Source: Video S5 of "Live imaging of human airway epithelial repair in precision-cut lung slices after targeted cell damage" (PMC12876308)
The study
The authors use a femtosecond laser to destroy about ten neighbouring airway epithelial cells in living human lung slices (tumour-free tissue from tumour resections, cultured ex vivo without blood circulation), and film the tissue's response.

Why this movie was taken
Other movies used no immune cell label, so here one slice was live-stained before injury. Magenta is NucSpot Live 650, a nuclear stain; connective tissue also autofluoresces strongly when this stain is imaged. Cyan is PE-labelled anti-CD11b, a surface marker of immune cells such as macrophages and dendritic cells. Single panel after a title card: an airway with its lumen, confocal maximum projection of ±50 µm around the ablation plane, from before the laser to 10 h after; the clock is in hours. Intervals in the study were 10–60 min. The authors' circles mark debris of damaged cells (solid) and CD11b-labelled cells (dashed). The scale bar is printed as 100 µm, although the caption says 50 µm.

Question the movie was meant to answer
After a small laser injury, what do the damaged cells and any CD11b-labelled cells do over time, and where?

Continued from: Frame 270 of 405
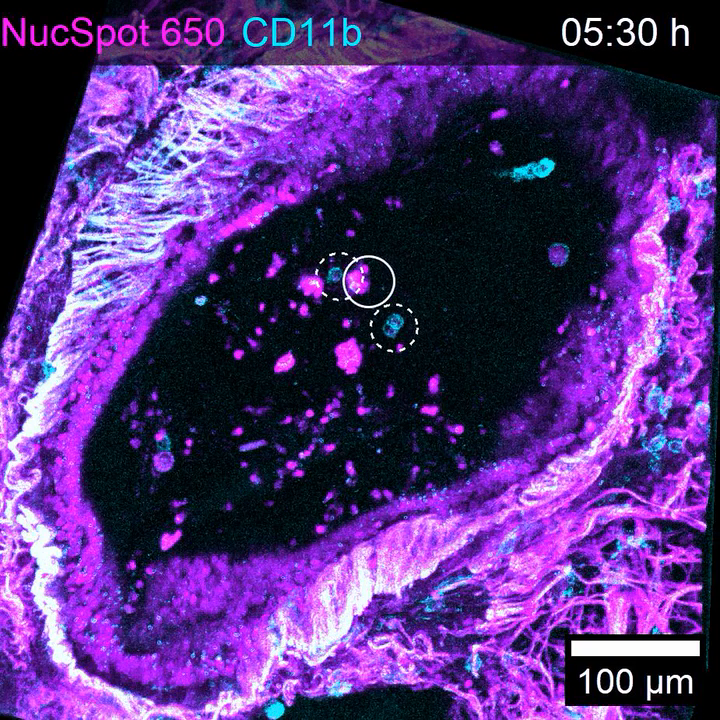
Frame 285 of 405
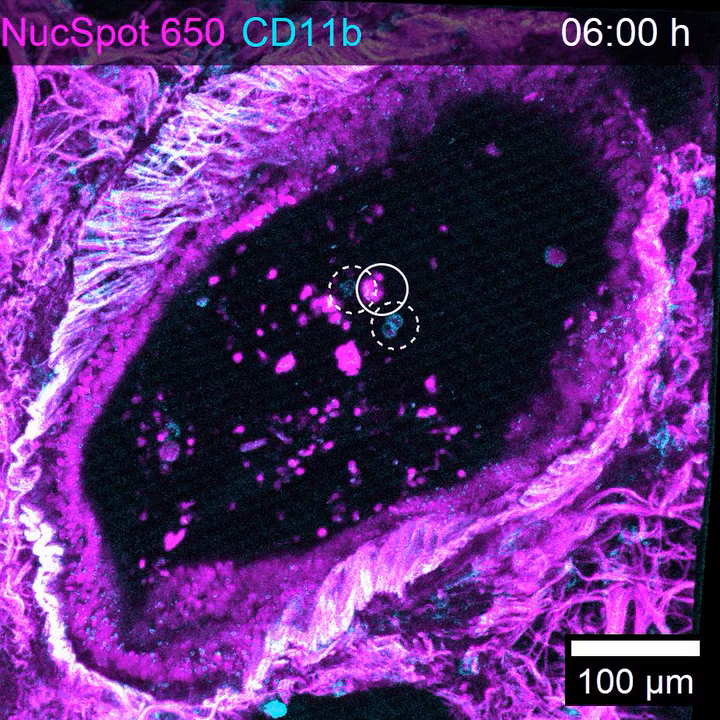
The dead epithelial cells and the CD11b-labelled cell beside them keep moving into the lumen as a pair. Both moved by nearly the same distance, with their spacing unchanged, while the two large luminal bodies stayed put. A second shared step fits attachment through adhesion or a mucus strand, and argues against continued chasing. The phagocyte's label is fainter. CD11b signal is weaker across much of the tissue, but this cell dimmed more than the other circled one, so it may also have shifted in depth or lost some label. No engulfment shows.

The adjoining dead material has broken into several NucSpot-bright pieces strung out beside the pair, probably as it loses cohesion. The injured wall shows no open gap at its surface: the bright strip of nuclei is still in place, over the nucleus-poor patch.

The circled luminal CD11b-labelled cell stayed still; the clump closed the gap to it by about a quarter, so this approach is not chemotaxis. The bright, tapered cell has vanished while its neighbour remains. Given its earlier speed, it probably crawled out of the imaged depth, and its turn toward the debris did not become an arrival.

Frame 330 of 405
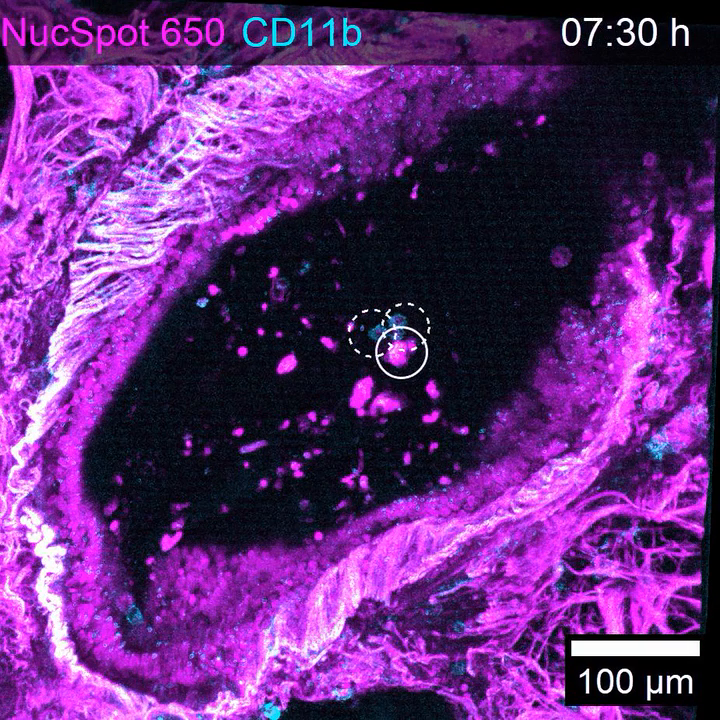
The dead epithelial cells have now met both circled CD11b-labelled cells, but mainly because the debris moved. The NucSpot-bright clump advanced slowly, then faster. It overlapped the luminal labelled cell at 7 h and lay just beyond it by 7.5 h, while that cell stayed nearly still. This meeting is therefore no evidence of chemotaxis by that cell. The cell from the injured wall followed the clump at a similar pace, fitting continued adhesion or a shared mucus strand, and the two labelled cells now adjoin. Contact is plausible, but overlap in depth could mimic it, and the clump has not been visibly engulfed.

The adjoining dead fragments gathered against one large luminal body, which then moved deeper as two pieces while its former companion stayed put. That body is no longer a fixed reference, and such local motion favours sticky mucus pulling selected debris.

The injured wall's surface still shows no open gap, but the nucleus-poor patch beneath the bright strip has not refilled, so repair of the full lining cannot be claimed. The far end of the airway faded, probably leaving the imaged depth.

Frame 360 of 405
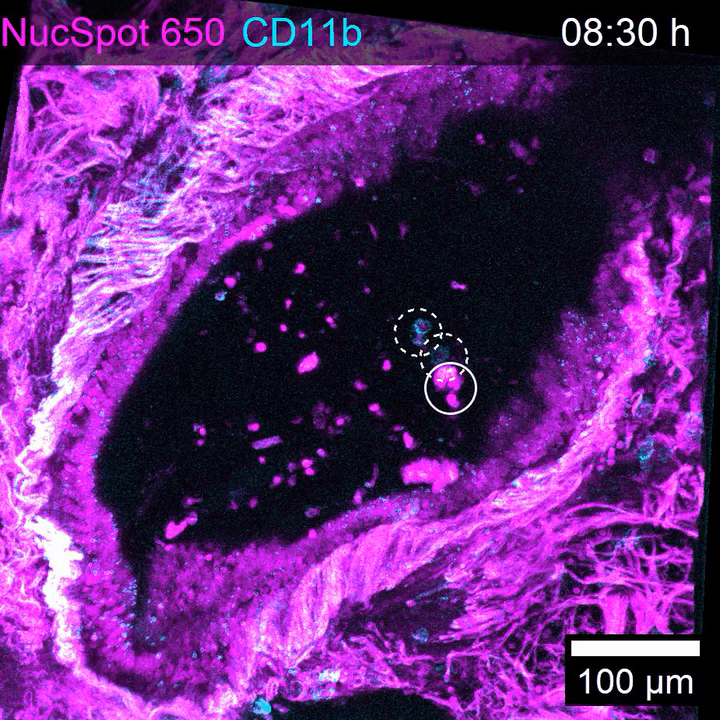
The dead epithelial cells continue across the lumen with one CD11b-labelled cell at their edge, while the other lags. The NucSpot-bright clump moved slowly, then faster, away from the injured wall. The labelled cell beside it kept pace, but the lagging one moved only about as far as nearby inert debris, widening its distance to roughly twice that of its neighbour. Their meeting therefore did not bind both cells to the debris. The laggard keeps the two adjoining rims of the luminal cell, so the companion is most likely the cell from the wall, although the two were crowded together at 8 h. The companion may adhere to the clump or share a mucus strand with it, but the clump remains lobed, with no visible engulfment.

The other large dead masses separated, then joined into one body close to the opposite epithelium. They moved far more than most scattered debris, supporting local, sticky transport, perhaps in mucus, though slow tissue deformation could contribute; the cause of the flow is not visible. So far, removal from the wall looks more mechanical than phagocytic. The injured surface shows no open gap.

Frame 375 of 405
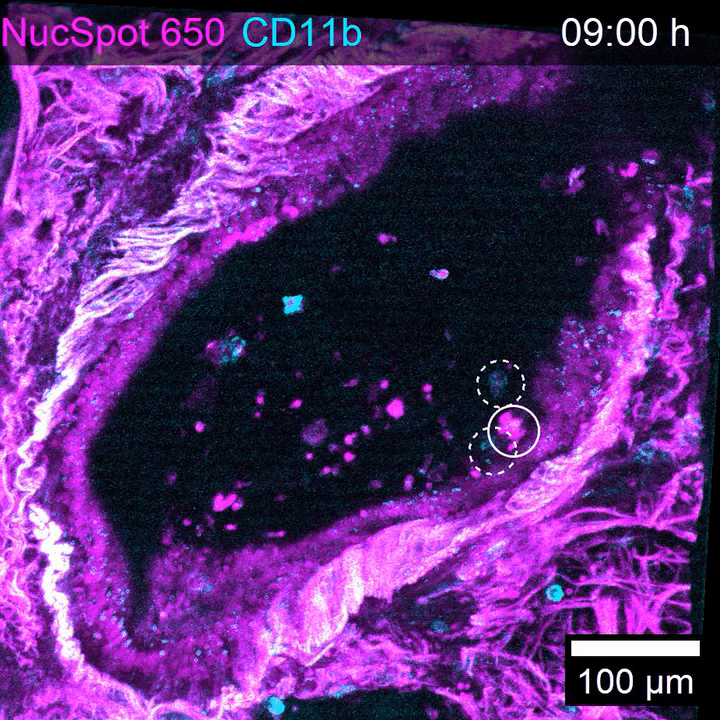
The dead epithelial cells have been carried across most of the lumen and now lie near the opposite epithelium, in their fastest step so far: about 60 µm in half an hour on the printed scale, roughly twice any earlier one. A large NucSpot-bright luminal body apparently moved a similar distance, and other debris shifted in varied directions, so luminal flow or tissue movement explains this better than phagocytes pulling the clump.

The two circled CD11b-labelled cells now flank the clump instead of both lying on one side. If the trailing cell is the one that lagged before, it was now carried along at least as far as the clump, while its companion passed to the far side. Their identities could be swapped, but either way the arrangement argues against rigid attachment. The far-side label is only faint specks, so that cell may be spread out, partly out of depth or breaking down. The clump remains lobed, without visible engulfment.

The joined dead mass is no longer visible beside the opposite wall, and bright CD11b-labelled cells appeared far from the debris, so contents are probably entering and leaving the imaged depth. The injured surface keeps its nuclear strip and shows no open gap.

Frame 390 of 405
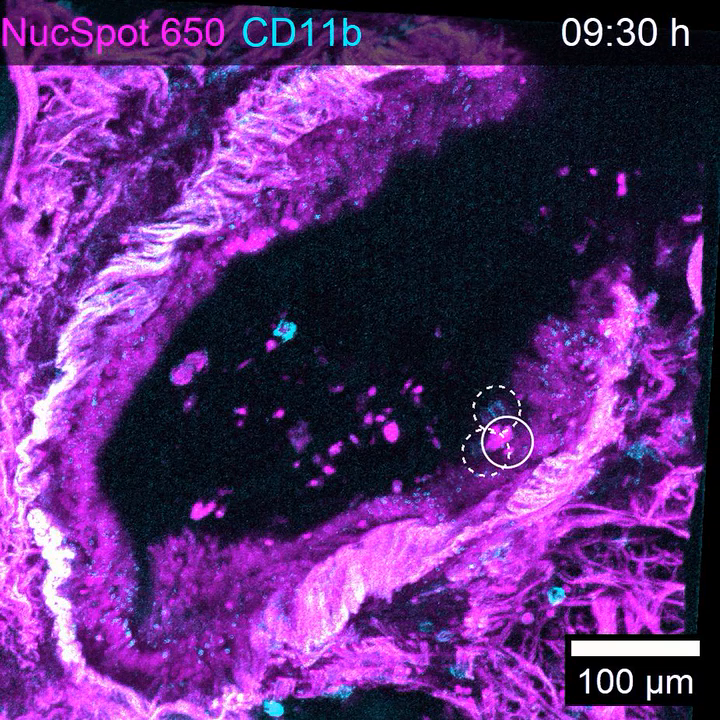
The dead epithelial cells have slowed and now lie against or very near the opposite epithelium, as if caught in the mucus or cilia at its surface, although overlap in depth could mimic contact. The NucSpot-bright clump moved only about half as far as the trailing CD11b-labelled cell, which closed roughly a third of the gap between their centres. That cell's step matches, in size and general direction, those of a large dead luminal body and the bright CD11b-labelled cell farther away. Shared drift toward a stalled clump therefore explains this approach without chemotaxis.

The trailing cell's label now looks more rim-like, fitting an intact surface, while the far-side cell is nearly too faint to identify. The clump remains unengulfed.

The opposite epithelium also shifted inward and its far end dropped from view, so slice movement or changing depth contributes to the narrowing gap. The injured lining still shows no opening, with its bright strip of nuclei in place.

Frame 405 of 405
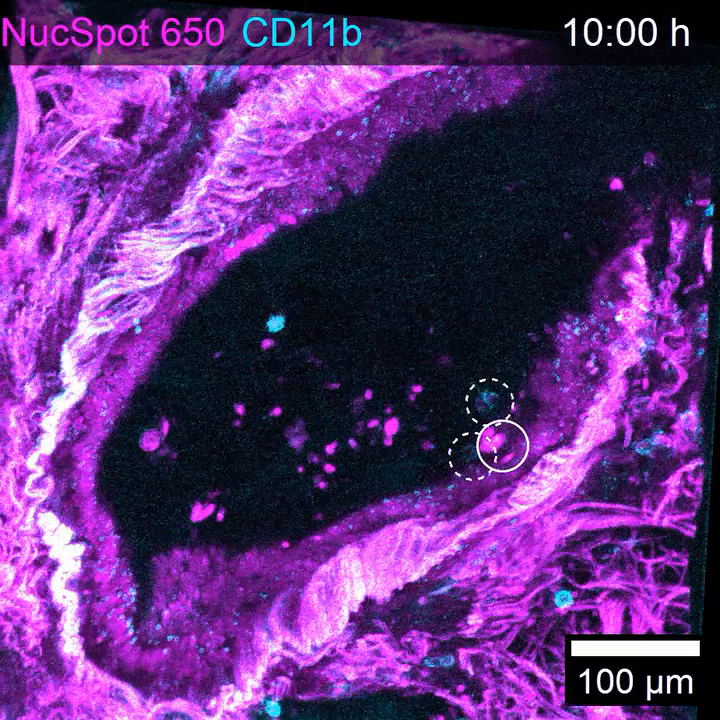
The circled dead epithelial cells end the movie out of the wall but not visibly engulfed. Their NucSpot-bright clump barely moved, yet it looks looser, with separate lobes and a small fragment beside it. The opposite epithelium drew back without taking the clump along, so firm trapping there now looks unlikely.

The trailing CD11b-labelled cell moved away, widening its gap to the clump by about a third, which weakens the case for lasting adhesion or continued pursuit. Its label is broader and clearer, while the far-side cell remains barely detectable. One large luminal body apparently travelled much farther than its neighbours, fitting patchy flow.

The injured surface shows no open gap, and its bright nuclear strip remains; if those are damaged cells, not all of the injury was shed. Over ten hours, one labelled cell's approach at about 3 to 4.5 hours is the best evidence for attraction; later encounters look largely passive. Removal of the shed debris was probably mainly mechanical, through detachment and carriage in the lumen, though phagocytes outside the imaged depth cannot be excluded.

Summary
The airway epithelium seals the lumen from the tissue beneath, and resident phagocytes can clear debris. With no circulation, the responders had to come from the slice. By 0:30 h after the laser, the killed cells formed a compact NucSpot-bright clump at the luminal margin. From 1:00 to 1:30 h it moved about 24 µm inward on the printed scale while the neighbouring wall edge hardly moved, and it kept separating afterwards. Neighbours may have extruded it, but no squeezing was resolved. A strip of bright nuclei covered the wound surface from 2 h, over a patch of wall with about half the nuclear signal of its flanks. No gap opened to the lumen, but a nuclear stain cannot show that the barrier was restored.

A CD11b-labelled cell became visible inside the injured wall by 2:30 h, left it, approached the clump from 3 to 4:30 h, then travelled with it. By 7:30 h the clump had also met a second labelled cell, or pair, that had hardly moved. Between 8:30 and 9:30 h the debris reached the opposite wall, and at 10 h it was lobed but not visibly engulfed. Selected debris moved with it, which suggests patchy flow in the lumen, although shifts in slice position and imaged depth contributed.

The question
Partly. The movie clearly shows a clump of damaged cells leaving the wall and crossing the lumen (frames 120–390), remaining recognisable at 10 h; other damaged cells may have stayed as the bright strip. One CD11b-labelled cell approached them at 3:30, 4:00 and 4:30 h (frames 210, 225, 240), when nearby large bodies hardly moved, and was beside them at 5:00 h (frame 255). This is the best evidence for attraction, but it is one cell with uncertain identity between frames. The second circled cell was reached by the moving debris (frames 285–330), and by 10 h the trailing cell had drawn away (frame 405). The movie does not establish chemotaxis, contact or phagocytosis. The paper's uninjured airway (Video S4) carries no CD11b label, so it cannot show how such cells move without injury.

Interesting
1. A strip of NucSpot-bright nuclei stayed in the injured wall through 10 h. In the paper's other nuclear-stain movie (Video S2), bright nuclei appear at the target after the laser, stay for at least 9 h and are gone at 24 h, so the strip is probably damaged, dye-permeable cells; compacted neighbours are the alternative. In fly epithelium, cells around a laser wound can survive membrane damage (PMC8476025), so some might recover. Membrane-impermeant dye, caspase staining and a basal cell marker such as KRT5 would help separate these.

2. The clump crossed the lumen at about 30 µm per hour on average on the printed scale, and even its fastest half-hour ran at only about 120 µm per hour. In isolated pig airways, mucociliary transport had a median of 75 µm per second centrally and 2.6 µm per second peripherally (PMC13433504), still far faster. Stagnant mucus or weak cilia is possible, but normal transport runs along the airway and so largely out of this cross-section; I am only moderately confident that transport was abnormal. Tracking inert beads in depth, filming ciliary beating, staining mucins and adding a mucolytic would test this.

3. A nucleus-poor patch, roughly 45 µm long on the printed scale, appeared in the wall beneath the strip by 1 to 1:30 h and was still visible at 8 h, before bright fibres covered that place. It probably marks the space the killed cells left, closed over at the surface first. Local swelling or fluid beneath the surface is an alternative, and my confidence is moderate because the view is a depth projection. A membrane stain, a junction marker such as ZO-1 and a basal cell marker would show whether living cells bridge and refill it.

